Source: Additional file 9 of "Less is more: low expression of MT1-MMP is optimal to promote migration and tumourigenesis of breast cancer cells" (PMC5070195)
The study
The authors made human breast cancer cell lines that stably express different levels of MT1-MMP, a membrane-bound matrix metalloproteinase, and compared their behaviour in 2D culture, in 3D culture and in chicken embryos.

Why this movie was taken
It is one of four matching time-lapses of 3D culture. This one shows the parental, untransfected MCF-7 cells, the reference for three MT1-MMP-expressing lines filmed in the other movies. Cells were embedded in 50 % Matrigel, a basement-membrane-like gel, and kept at 37 °C and 5 % CO2; filming took place between days 2 and 5 of culture. Single panel, transmitted light with an orange tint; no fluorescent marker is described for this movie. Z-stacks (100 µm, 5 µm steps) were taken at 20× every 30 min for 72 h, and the focal planes showing colony features most clearly were compiled, so some objects are out of focus. The printed clock runs from 00:00 to 72:00 (hours:minutes). Scale bar 100 µm.

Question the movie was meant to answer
How do the shape, outline and surroundings of parental MCF-7 colonies behave over three days in 3D culture?

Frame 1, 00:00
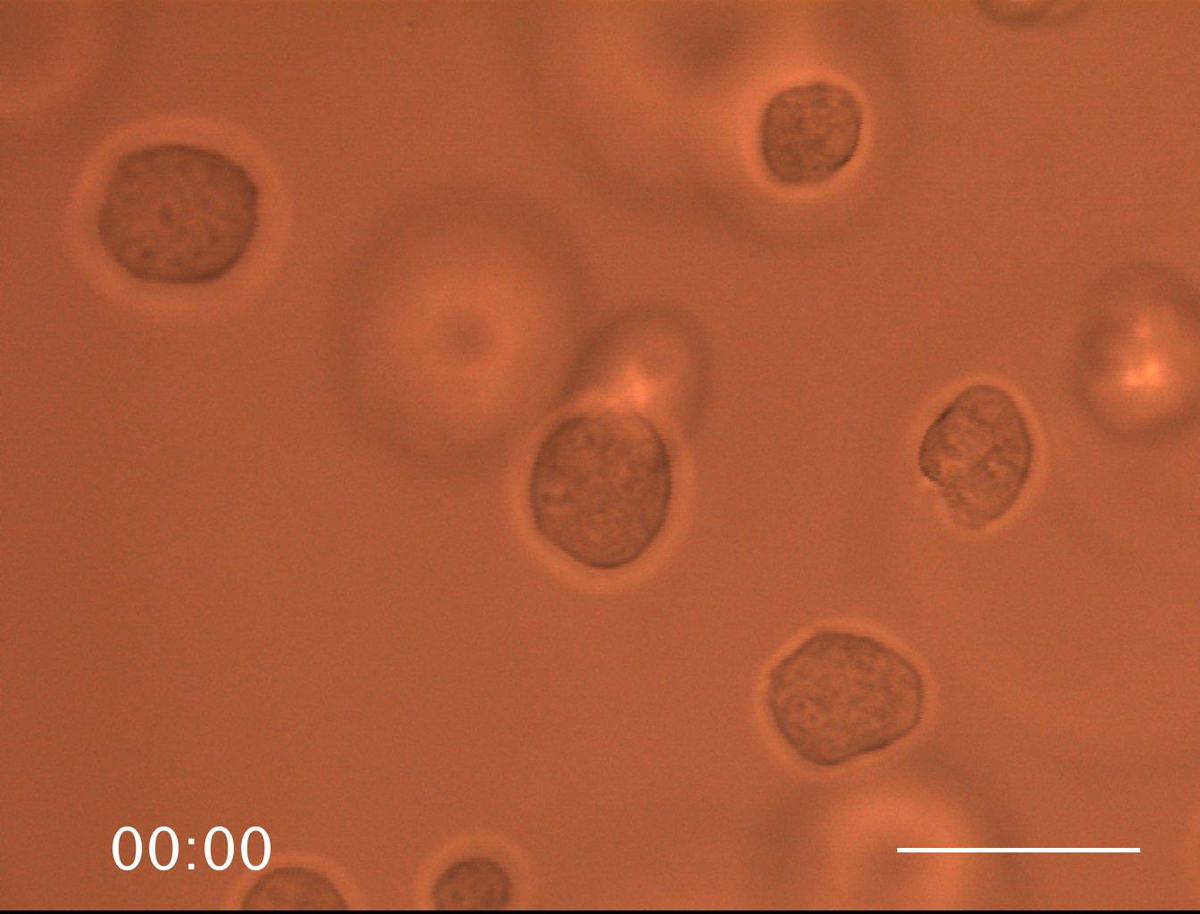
MCF-7 cells, an oestrogen-receptor-positive luminal breast cancer line, have assembled into compact colonies inside a gel rich in laminin and collagen IV. In other work these cells keep E-cadherin junctions, which, with cortical tension, pull a group into a rounded mass, while integrins bind the matrix at its rim. Parental MCF-7 cells are known to make little or no MT1-MMP, the membrane-anchored protease that cleaves pericellular matrix and activates proMMP-2. The movie therefore asks what colonies do over three days without that added protease: whether they grow, keep a closed outline and leave the gel around them intact.

At about day 2 of culture the colonies are separate and mostly rounded, roughly 40 to 65 µm across, too large for single MCF-7 cells. Individual cell borders are hard to trace within their granular interiors, which fits tight packing, and no lumen is evident. Their edges are mostly smooth, with no protrusions or cells escaping into the gel, which looks featureless, although transmitted light would not reveal fine matrix cleavage. One colony, on the right, is notched, with a paler lobe beside the indentation; this may be a loosely attached or dividing cell, or uneven packing. Blurred discs are probably colonies at other depths.

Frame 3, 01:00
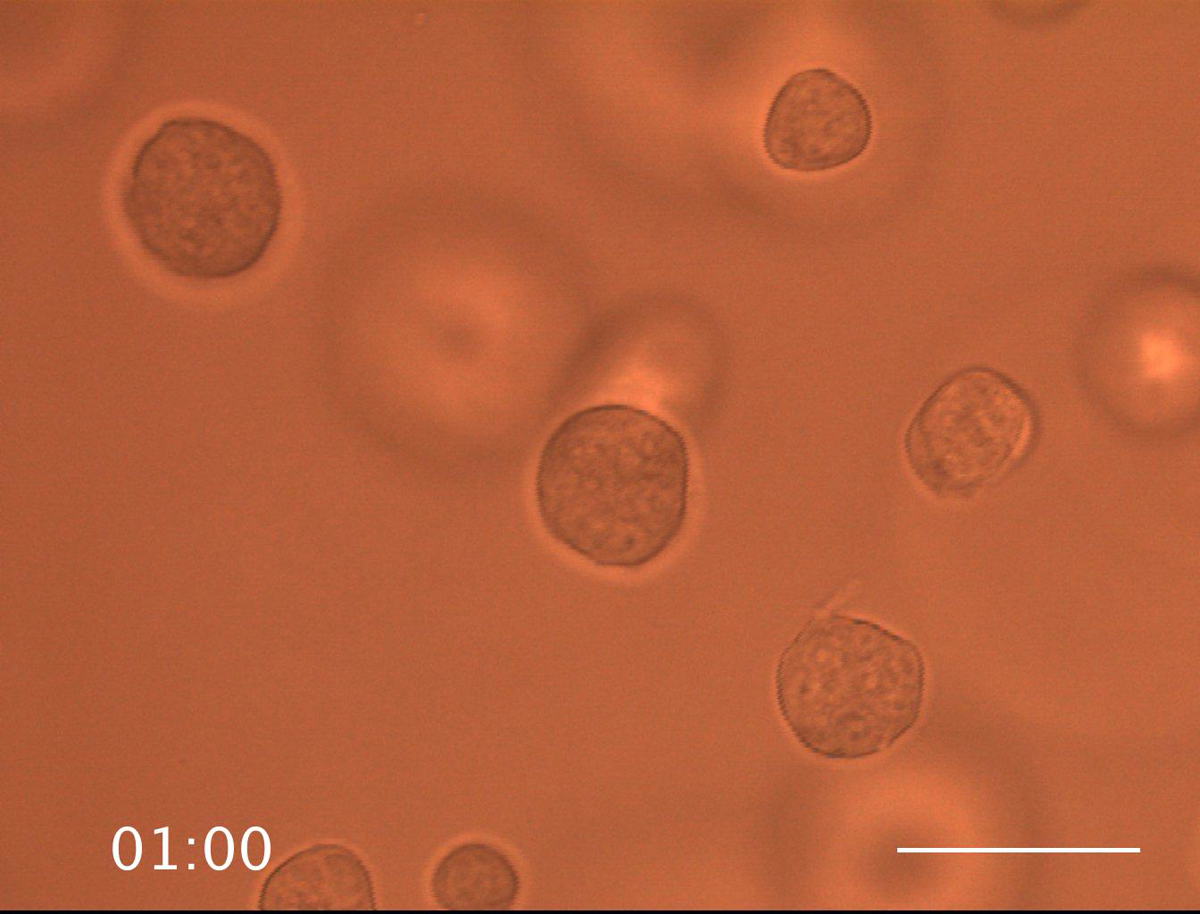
The colonies are remodelling their shape as whole bodies within an hour, so their rounded form is actively maintained by living, moving cells. The angular colony below the notched one becomes nearly circular, the flattened colony at the far left rounds up, and the notch largely closes while its pale lobe becomes less distinct. That favours a cell being drawn back into the group, or a turning, uneven colony, over one detaching. Cortical actomyosin tension acting across E-cadherin junctions is the probable driver. Coherent rotation, known from other epithelial spheroids in Matrigel, could also alter these outlines, but half-hour sampling cannot follow individual cells.

The newly rounded lower colony now has a thin, pale projection about 15 µm long at its upper rim, possibly a membrane protrusion probing the gel or a shed fragment; no cell has left. Colonies shift by unequal amounts, up to about 10 µm, so stage or gel drift alone does not explain it. Slight size differences are too dependent on focal plane to show growth.

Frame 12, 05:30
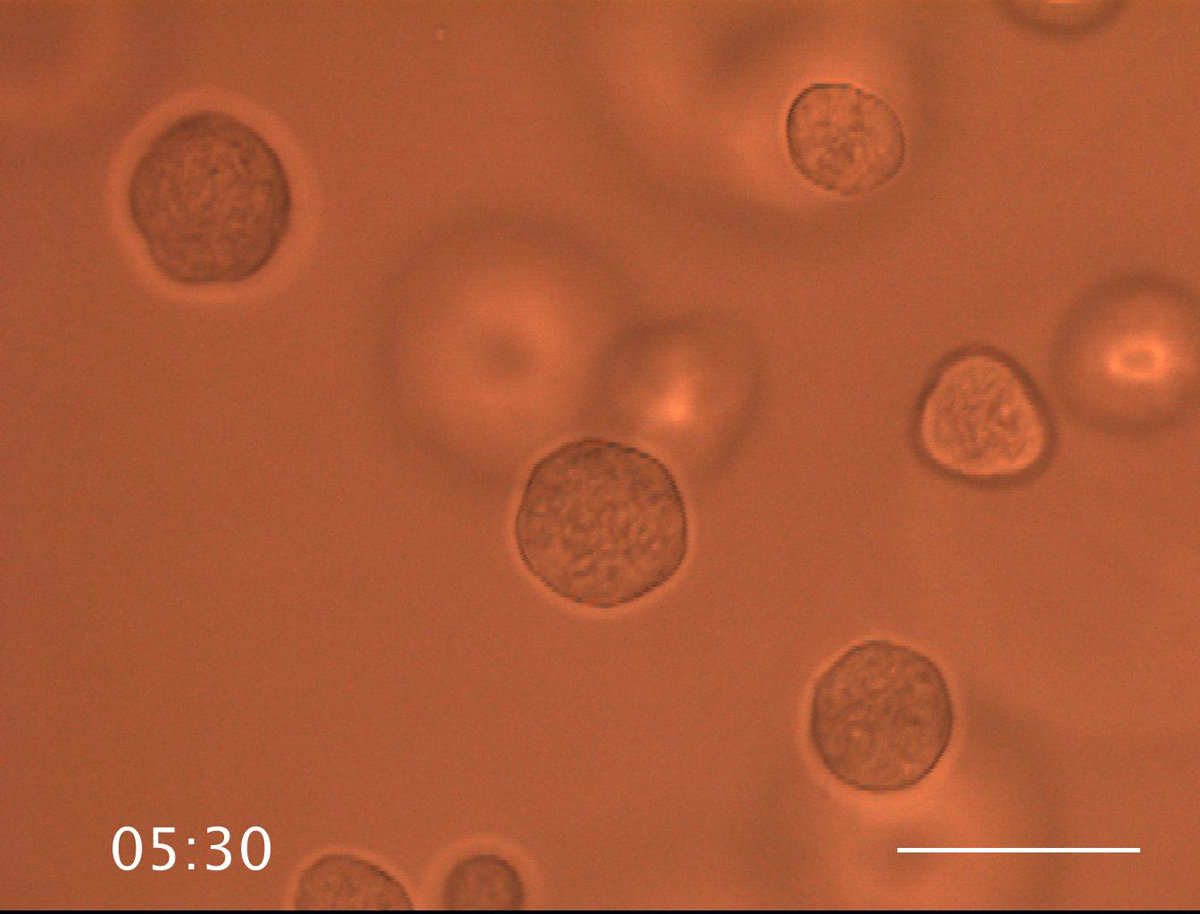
The colonies keep rounded, closed outlines while their surfaces are continually pushed out and pulled back, a dynamic balance between cells moving at the rim and cohesion of the group. The far-left colony bulges toward its neighbours at 02:00, becomes pointed and angular, then rounds up by 04:00. The previously notched colony becomes nearly smooth, indents at a new place around 05:00, and by 05:30 is a rounded triangle. That relocation favours internal rearrangement or turning over permanent repair of one defect, though its focal plane also changed.

The lower colony's thin projection is not a single one: two threads stand on its upper rim at 01:30–02:00, and after these fade by 02:30 short threads appear at other points of the rim at 03:30 and 05:00. Thread-like protrusions repeatedly gripping and releasing the gel would fit this better than one shed fragment, though fine debris stuck to a turning colony is possible. No cell follows them into the gel.

Colonies drift steadily in different directions, the central one by about 17 µm while the far-left one moves only about 3 µm; uneven gel deformation and slow colony movement could both contribute. The far-left and central colonies gain roughly 13–15% in projected area and the lower one only about 5%, so proliferation is plausible but not established over so short a time.

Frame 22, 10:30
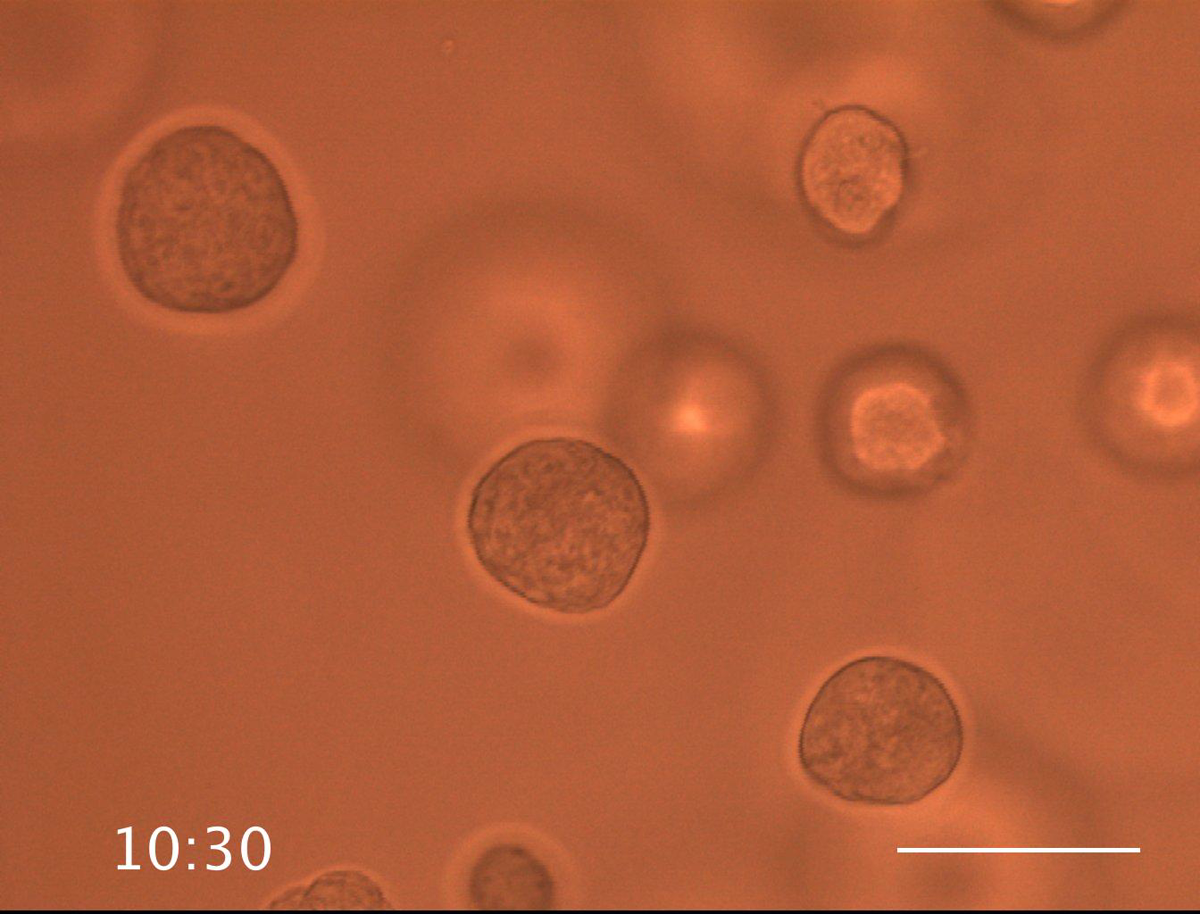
The colonies stay cohesive while cells at the rim bulge out and are taken back in, and several colonies are now probably growing. A lobe appears under the central colony at 06:30 and is gone by 07:00; the far-left colony pushes out a broader one at 07:00, gone by 08:00. The upper colony shows a rounded pale cell at its rim from 06:30, becomes a cluster of distinct lobes at 08:00, then recompacts by 09:30. Mitotic rounding and division would fit, as would briefly loosened packing; no chromosomes or daughter cells can be resolved.

Fine threads now extend from the upper colony's rim, perhaps thin protrusions gripping the gel, perhaps debris. No cell has left.

The right-hand colony travels about 37 µm toward the central one, while its blurred neighbour moves the opposite way, so stage drift cannot explain it; traction or local gel deformation could.

The far-left, central and lower colonies have gained roughly 10–20% in projected area, which strengthens the case for proliferation, though flattening or focus may contribute.

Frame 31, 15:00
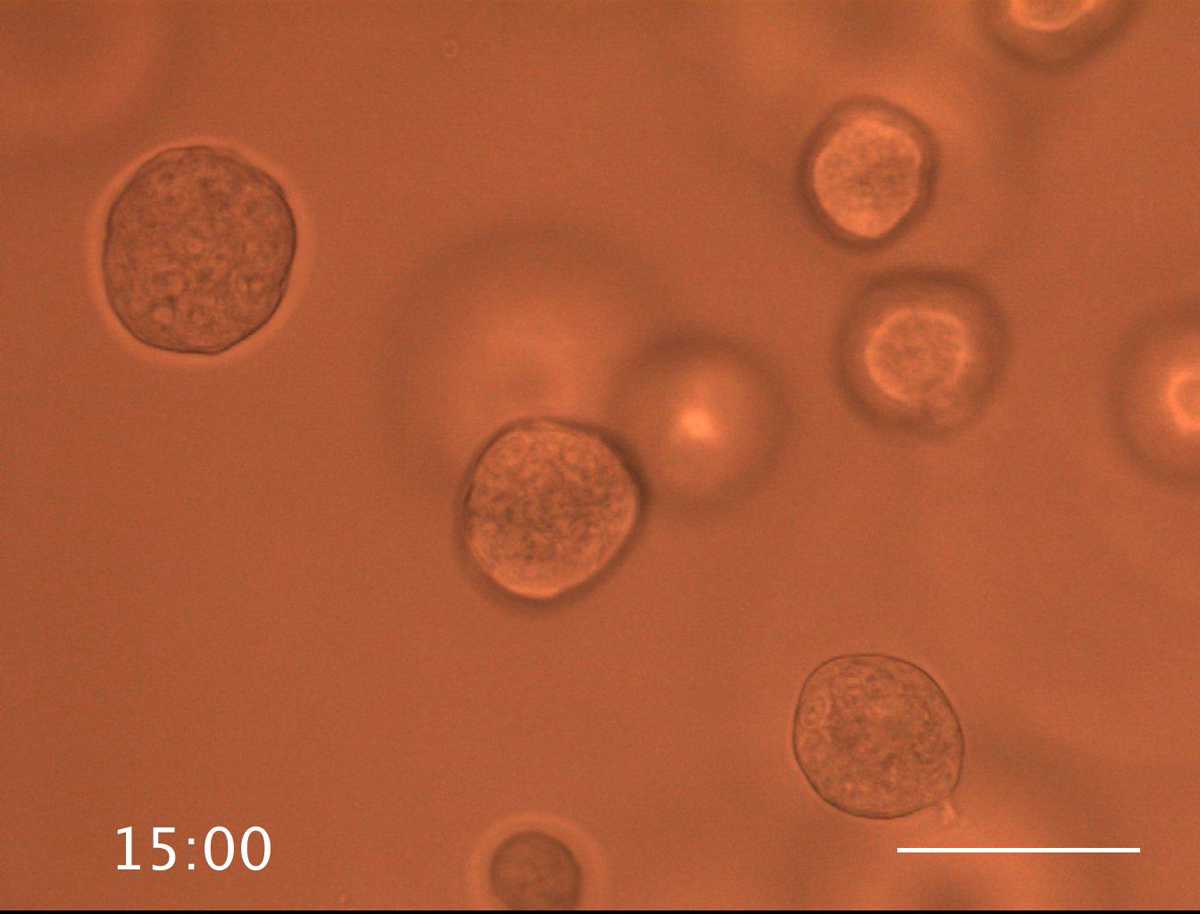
The colonies keep enlarging as closed masses while cells at the rim reshape the outline. The far-left colony now spans about 79 by 85 µm, and it and the lower one each gain nearly a fifth in projected area. That is more than MCF-7 doubling times of about a day or longer would predict for 4.5 h, so division is probably joined by flattening, turning or focus. The central colony gains only about 5%.

Reshaping stays reversible: the central colony stretches and tapers at 13:30, then is compact by 14:00.

The right-hand colony moves about 30 µm toward the upper one, mostly before 13:30, then stalls. Earlier it headed for the central colony, so it is not steadily attracted to one neighbour. A pale tuft at its rear tapers at 13:30, perhaps a retracting protrusion or adhering debris. The lower colony shows a similar tuft at 15:00. The upper colony's threads fade as its focus changes, so retraction is uncertain. No cell visibly invades the gel.

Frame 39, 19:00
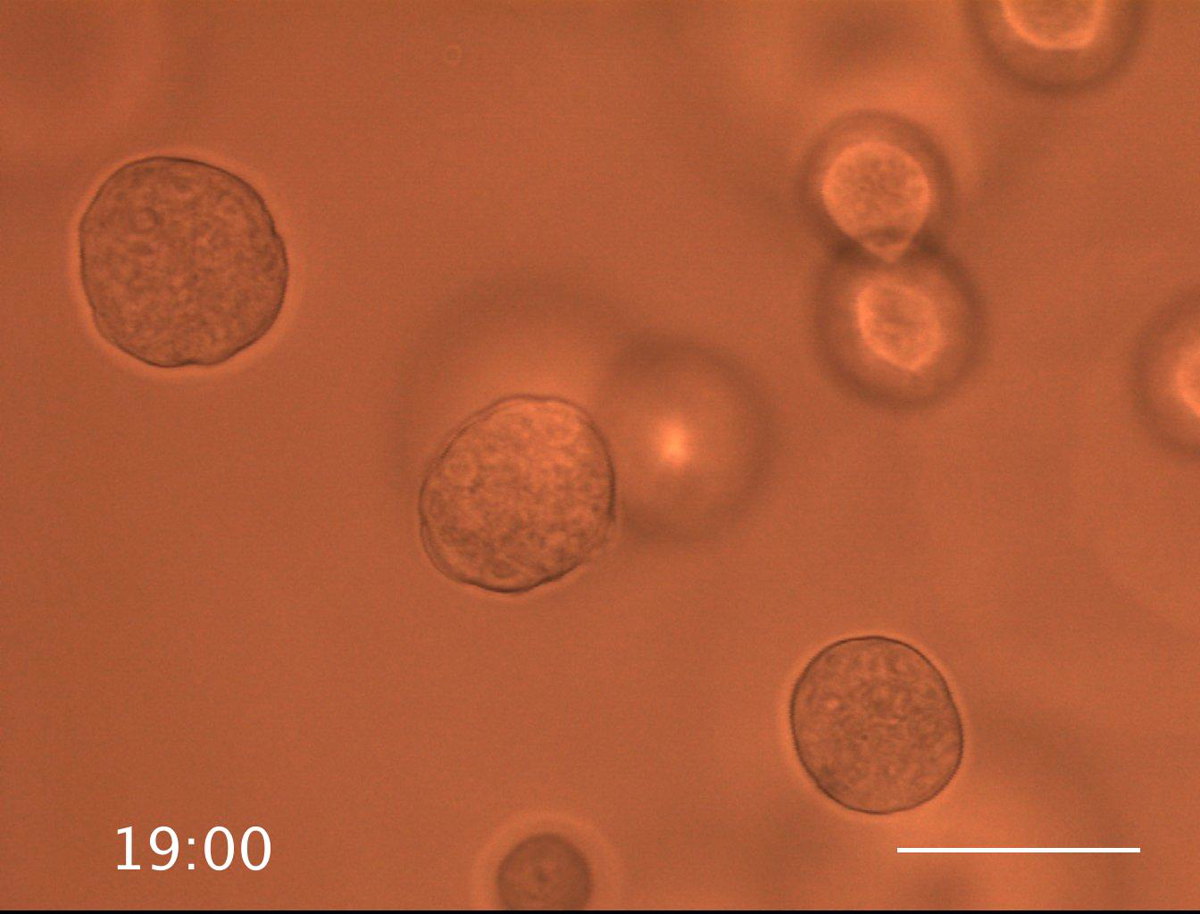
Two neighbouring colonies are now approaching each other closely, with outlines meeting in projection, while the others stay separate. The right-hand and upper colonies' centres go from about 77 to 55 µm apart, mainly through movement of the right-hand one. At 19:00 the upper colony extends a tapered tip toward its neighbour. Cell traction through the gel, or one colony sensing matrix pulled by the other, could drive this, but blur leaves true contact unproven. The right-hand colony's stall at 15:00 was therefore temporary.

Cohesion still reverses surface changes: the far-left colony's rim bulge at 17:00–17:30 is reabsorbed by 18:30, and the small bottom colony becomes lobed, then appears round again. The lower colony's tuft shifts from lower right to the right rim by 16:30, which hints at turning, though attached debris could slide; it is no longer evident at 19:00.

The far-left and lower colonies gain roughly 10% in projected area, compatible with continued proliferation; the central one's larger gain coincides with a focus change. No invading cells are visible.

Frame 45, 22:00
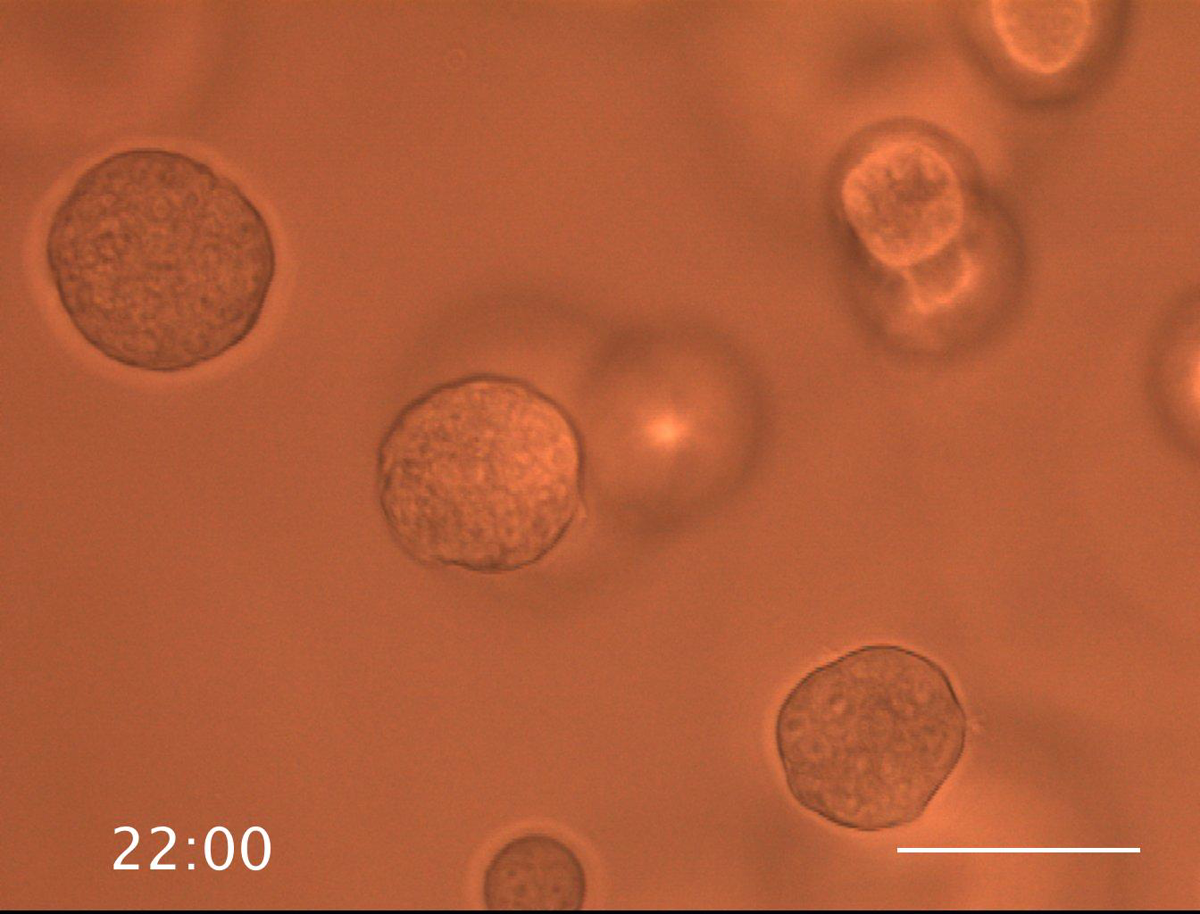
The two neighbouring colonies keep closing in, and their bodies now overlap in projection. Their centres go from about 55 to roughly 30–40 µm apart, and the upper colony's tapered tip becomes blunt by 20:00, as if a leading bulge were being absorbed into a broader contact. Adhesion followed by merging through E-cadherin is possible, but the upper colony is sharper than its partner and may simply lie at another depth. The partner's shrinking bright area is probably optical overlap rather than cell loss.

Elsewhere, cohesion still recovers fast: the far-left colony pushes out a broad lobe at 21:00 that is gone by 21:30, too large and brief to be growth. That colony and the lower one each gain about 9% in projected area over the three hours and the central one about 6%, consistent with continued proliferation.

The lower colony's tuft is again visible at its right rim from 21:00, so its earlier disappearance need not have meant loss or retraction. No cell escapes into the gel.

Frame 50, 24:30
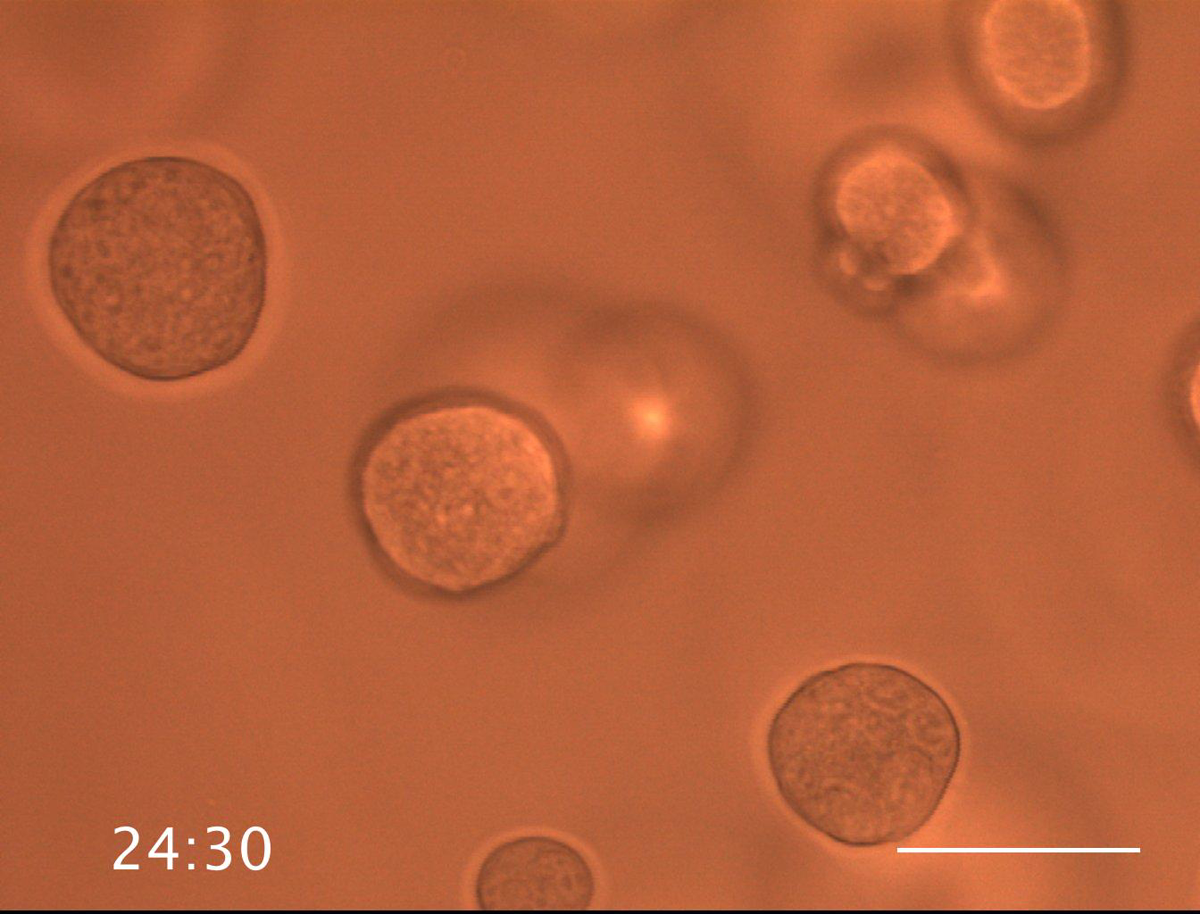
The paired colonies have not fused: after closing in for hours, their centres move apart again, from roughly 33 to 43 µm, mainly because the lower partner shifts outward. This weakens the idea of merging through E-cadherin and favours colonies passing at different depths, or a contact too weak to hold them.

The upper colony's surface opens abruptly at 24:30, when several small rounded bodies appear on its rim away from the partner, after a mostly smooth outline at 24:00. At roughly 6–10 µm across they are much smaller than the 25–30 µm lobes of 08:00 and smaller than a whole MCF-7 cell, so blebs from one or two cells, or shed fragments, fit better than whole cells loosening. Blebbing can come from a dying cell, a dividing cell or a brief failure of the cortex, and one time point cannot separate these. The bodies stay against the rim in projection, so this is not invasion.

Cohesion still prevails elsewhere: the lower colony's point at 24:00 is gone by 24:30. The far-left and lower colonies gain only about 2–3% in projected area, suggesting that their earlier short-term gains overstated steady growth, since flattening and turning also alter area. The topmost colony drifts about 15 µm toward the pair.

